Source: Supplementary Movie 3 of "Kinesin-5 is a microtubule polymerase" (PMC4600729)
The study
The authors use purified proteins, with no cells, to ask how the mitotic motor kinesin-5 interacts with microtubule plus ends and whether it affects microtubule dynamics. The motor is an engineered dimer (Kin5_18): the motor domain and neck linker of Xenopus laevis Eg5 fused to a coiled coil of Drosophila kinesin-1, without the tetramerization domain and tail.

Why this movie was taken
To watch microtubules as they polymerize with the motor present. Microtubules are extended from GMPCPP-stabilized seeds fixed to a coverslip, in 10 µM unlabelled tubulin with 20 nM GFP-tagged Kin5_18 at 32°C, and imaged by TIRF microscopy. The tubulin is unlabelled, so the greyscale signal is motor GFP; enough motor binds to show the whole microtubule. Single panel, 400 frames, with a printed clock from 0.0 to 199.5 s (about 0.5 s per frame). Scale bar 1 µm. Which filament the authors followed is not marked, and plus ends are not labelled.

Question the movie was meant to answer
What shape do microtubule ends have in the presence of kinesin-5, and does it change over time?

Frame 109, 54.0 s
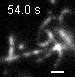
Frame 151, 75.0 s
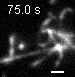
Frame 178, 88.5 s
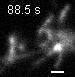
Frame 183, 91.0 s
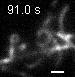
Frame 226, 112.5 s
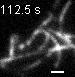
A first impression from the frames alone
A strongly curled end straightens at constant length, stays straight, then elongates. Frames: the outer part of the hook is curled through about 37-77 s, with partial loosening around 50-53 s. At 79.5 s it is a straighter shaft with a dim curved remnant, and by 85.5-88.5 s it is almost straight at about the same visible length. It then lengthens by about 0.4 µm by 112.5 s and is not seen to curl again. Knowledge: an intact tube should not curl at sub-micrometre radius from thermal motion, while open sheets are flexible and can be curved. Inference: a long curved sheet, probably kept open by bound Kin5_18, closed into a tube and growth continued as a tube. The sequence of curl, straightening and straight growth answers the movie's question most directly. A rotation or release from the glass could mimic the straightening, but would not by itself explain the lasting straightness and later growth.

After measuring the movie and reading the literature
A hooked microtubule end straightens and keeps growing
With the mitotic motor kinesin-5 present, the free end of one microtubule stayed tightly hooked for about 78 s, opened within a few seconds with little change in length and then grew on nearly straight, which is a further example of a behaviour the paper itself describes.

The movie asks what shape microtubule ends take with kinesin-5 and whether it changes. The reader chose the hook at upper right, not the looping filament in the paper's figure. Everything here rests on one filament and one related event. The decisive test, counting protofilaments before and after, cannot be run: tubulin is unlabelled and only motor is seen.

The event is real. The end is hooked from the first frame, outer radius near 0.4 µm, and loosens and tightens until about 78 s. Between 78.5 and 81 s it opens; base-to-tip turn falls from 126° to 64° and later to 30-55°. Length is kept within about 10%, with a slight drop from 1.73 to 1.65 µm. The end then adds 0.3-0.4 µm by about 112 s. Two corrections: the final shape is gently bent (radius 1.0-1.4 µm), and the tip reaches the top of the field at about 114-117 s, so its lasting straightness was seen only briefly. The shaft that had been hooked stays open to about frame 390.

Simple artefacts fail. Drift is at most 0.25 px and the focus dip follows the main opening. A rigid curl turning about its stalk could not raise the arc's top or lengthen the end-to-end distance from 1.15 to 1.63 µm.

In Movie 2, with the same motor, one loop opens and merges into a straight shaft. The one microtubule in the kinesin-1 movie shows no curl.

Sheet closure is plausible but not shown. A closed tube should not curl this tightly from heat (established knowledge). Yet motor signal per length does not clearly rise: ratio 1.06, or 1.10 (0.98-1.26) in the block test. The later straight growth is about as bright. A nearly full-width sheet that closes would fit; so would a tube bent by outside force and released. Nothing shows that the motor held a sheet open.

Growth was 6-8 nm/s while hooked and 20-24 nm/s after opening. Movie 2's curl grew at about 17 nm/s while curled, which speaks against a rule.

The paper already says that curved ends straighten, 'zipper up' and become straight microtubules, tentatively as protofilament bundles closing into a tube. Its figure crop leaves this hook out, and Fig. 2 and the supplement do not plot it. This is an unplotted further example of a published result and deserves a low score.

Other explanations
1. A tube or near-complete tube bent by outside force (motors stuck to glass, a neighbour, attachment to the coverslip) and then released: about 28%. For: no clear change in signal; crowded field; a neighbouring filament reaches towards the hook base at about 83-85 s. Against: the tip appears free; curls are reported as absent with kinesin-1; the chamber was blocked with Pluronic and casein; that contact comes after the main opening at 78.5-81 s. Untested: no marker of glass contact.
2. The curl broke off or shrank while a second, straight branch grew from the same base: about 10%. For: at 78.5-79.5 s a bright straight stump with a dim curved remnant; length dips to about 1.5 µm at 79.5-81 s and is slightly lower afterwards. Against: the end opens continuously through frames 159-165 with nothing left behind; a new branch would need about 0.7 µm of growth in a few seconds.
3. Rotation of a rigid curl, or tilt out of the evanescent field: about 5%. Against: rotation about the stalk cannot raise the top of the arc from y=11 to y=5, nor raise end-to-end distance from 1.15 to 1.63 µm at nearly equal contour length.
4. Focus, drift or frame artefact: under 2%.

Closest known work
Nearest, opened: PMC4600729 (the source). Same phenomenon, motor and explanation; differs only in the filament followed and in having no contour, speed or signal measurement for it. Left as new: numbers for one more event.
PMC3243706 (opened, passages): a model of growth by closure of a curved sheet into a tube; same mechanism, but simulated, with no motor and no micrometre hooks seen live.
PMC7041679 (opened, passages): CLASP2 binding curved protofilaments; not about straightening.
Chrétien et al. (only as cited in PMC4600729, not opened): curved structures at growing ends by cryo-EM, mean under 300 nm, rarely up to 2 µm.
PMC7387542 and PMC12146719 (abstract openings only): flared or clustered bent protofilaments at microtubule ends.
PMC5383399 (abstract opening only): kinesin-4 pausing growth at plus ends.

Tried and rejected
Focus or drift as the cause (rejected, the defocus follows the opening). Rotation of a rigid curl (rejected on top height and end-to-end distance). A gain of motor signal on closure (none shown, up to about 25% not excluded). Slow growth while curled as a general rule (not repeated in Movie 2). Growth after merging in Movie 2 (not measurable; the tip trace falls to 1.56 µm in dim frames, then jumps to 3.9 µm where it meets a neighbour). Searches for another report of micrometre hooks straightening with a motor (only the source paper found). Polarity not established: no seed or end label in the movie.

